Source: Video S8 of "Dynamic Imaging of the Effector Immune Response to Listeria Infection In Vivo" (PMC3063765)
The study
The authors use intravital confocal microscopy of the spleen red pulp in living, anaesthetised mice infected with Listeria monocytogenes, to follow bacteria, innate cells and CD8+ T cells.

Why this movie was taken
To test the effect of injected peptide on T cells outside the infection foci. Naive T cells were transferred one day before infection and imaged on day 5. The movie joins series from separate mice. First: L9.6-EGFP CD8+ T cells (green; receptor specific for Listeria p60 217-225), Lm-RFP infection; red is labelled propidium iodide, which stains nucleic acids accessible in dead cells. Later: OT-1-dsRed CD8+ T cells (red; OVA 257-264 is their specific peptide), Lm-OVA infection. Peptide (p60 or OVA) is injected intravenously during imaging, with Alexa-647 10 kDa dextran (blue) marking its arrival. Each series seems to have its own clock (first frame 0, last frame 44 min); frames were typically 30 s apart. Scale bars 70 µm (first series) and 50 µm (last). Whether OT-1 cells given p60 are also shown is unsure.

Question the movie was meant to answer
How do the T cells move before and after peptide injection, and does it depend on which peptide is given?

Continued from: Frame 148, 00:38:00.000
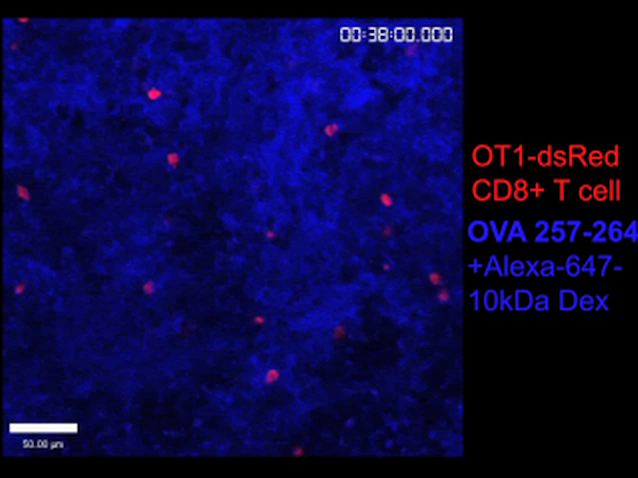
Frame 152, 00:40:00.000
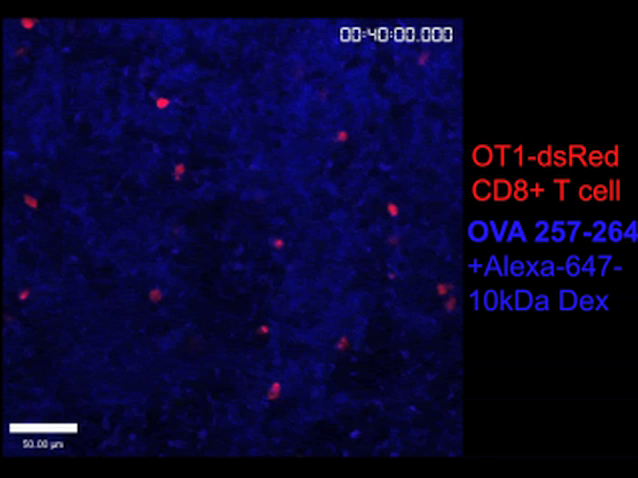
OT-1 T cells remain arrested 5.5 minutes after OVA arrived, still carried by the spleen rather than crawling through it. Over two minutes, about 15 cells shift together in one direction by roughly 6-12 µm. Allowing for that shared motion, most move only about 1-3 µm and the largest differences are about 4-5 µm, partly shape change. At a similar stage after p60, one cell in this mouse crawled about 34 µm in 2.5 minutes.

Arrest still leaves the cells able to reshape. The two-lobed upper cell becomes compact by 39:00, a neighbouring cell further across turns irregular with a small projection, and the lowest bright cell lengthens without breaking away. Such movement in place fits active actin in cells held by receptor-triggered adhesion, perhaps probing peptide-bearing hosts.

The dextran dims markedly across the whole field as the bolus clears, without any return of crawling. Some tracer remains, so full persistence beyond the bolus is not yet shown.

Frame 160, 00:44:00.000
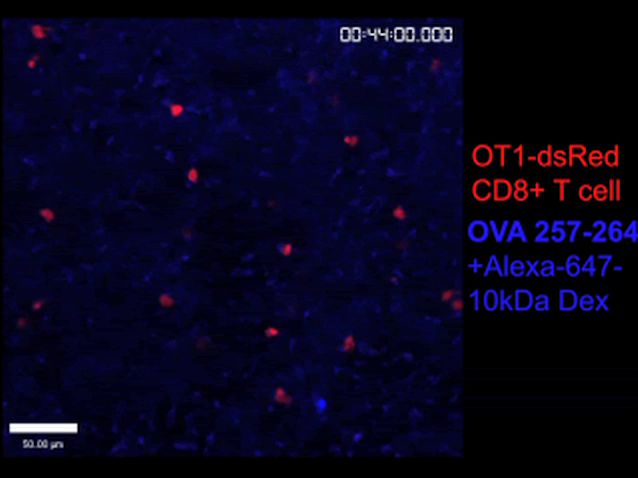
The OT-1 T cells stay arrested 9.5 minutes after OVA arrived, and the hold now outlasts about three quarters of the tracer, much as in the L9.6 mouse. Over four minutes about 15 cells drift the same general way by roughly 4-15 µm, farther on one side of the field than the other, as expected of a deforming spleen. Relative to neighbours, most move only a few micrometres, whereas fast baseline crawlers would cover about 40 µm.

Held cells keep reshaping: one upper cell extends a small lower lobe by 41:30 and retracts it by 42:30, its neighbour forks late, and the lowest bright cell turns irregular. A far-red body near that cell brightens by 42:00 and persists, perhaps a tracer-laden phagocyte.

OT-1 cells in this mouse crawled through p60 but stopped with OVA, so the peptide, not injection or dextran, best explains arrest. Lasting OVA on MHC, receptor signalling and adhesion probably underlie it, but are unseen. The control is strongest if this host, like those in related recordings, carries the H-2Kd needed to present p60, which this movie does not show.

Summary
Five days into *Listeria* infection, effector-stage CD8+ T cells outside foci patrol the red pulp by amoeboid crawling at roughly 6-10 µm/min, while others stay held in place. In the first mouse, L9.6 cells crawled until p60 arrived at 16:00; its dextran spread through the open circulation within a minute. The main movers stalled within about a minute, one crawled on until about 22:00, and most cells stayed put to 29:30, with a few creeping. Propidium iodide did not rise.

In the second mouse, OT-1 cells crawled before p60 arrived at 20:00 and kept crawling until 34:00, some at about 14 µm/min. OVA arrived at 34:30. By 36:30 cells moved little beyond shared tissue drift, and they stayed arrested to 44:00 while still changing shape. Relative to neighbours, typical two-minute travel was about 5 µm before injection, 11 µm late after p60 and 2 µm late after OVA.

The likely mechanism, known from other work and unseen here, is that injected peptide loads onto host MHC, and receptor recognition raises calcium and strengthens integrin adhesion, overriding migration.

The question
T cells crawl before injection and stop after their own peptide, so movement does depend on the peptide. The movie answers this fairly clearly for OT-1 cells: the same mouse shows crawling through p60 (20:30-34:00) and arrest with OVA (35:30-44:00), so injection and dextran alone do not explain the stop. L9.6 arrest (16:00-29:30 against 0-15:00) agrees, but no control peptide was shown for those cells.

Specificity is therefore well supported but not complete. There is one mouse per series, the peptides were given in fixed order, and few cells were tracked. p60 needs H-2Kd (PMC5958313); related recordings used CB6/F1 hosts, which carry it, but this mouse's strain is not shown. Some cells were already held beforehand.

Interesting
1. Arrest outlasts most of the tracer. L9.6 cells stayed stopped as dextran fell to about an eighth of its peak, and OT-1 cells as it fell to about a quarter. Peptide kept on MHC, or self-sustaining adhesion, could explain this; p60 217-225 complexes last with a half-life of about 300 minutes in infected cells (PMC3299774). The persistence is fairly certain, its cause is not, because dextran may clear differently from peptide. Test: block peptide-MHC or integrins after arrest, and image for hours.

2. Stopped cells keep reshaping. Lobes and forks come and go without net travel, so arrest probably anchors cells without freezing actin, perhaps while they probe hosts. The shape changes are fairly certain, though focus shifts contribute; probing is a guess. Test: image calcium and actin reporters alongside labelled host cells.

3. Some cells hold before any peptide. The anchored L9.6 pair stayed throughout, while one other L9.6 cell and some OT-1 cells held and then moved off. Residual antigen, adhesive niches or tight cords could be responsible; in infected liver, p60 raised L9.6 arrest even far from foci (PMC5958313). The holding is certain, its cause open. Test: compare transferred T cells of irrelevant specificity, with or without MHC class I blockade.

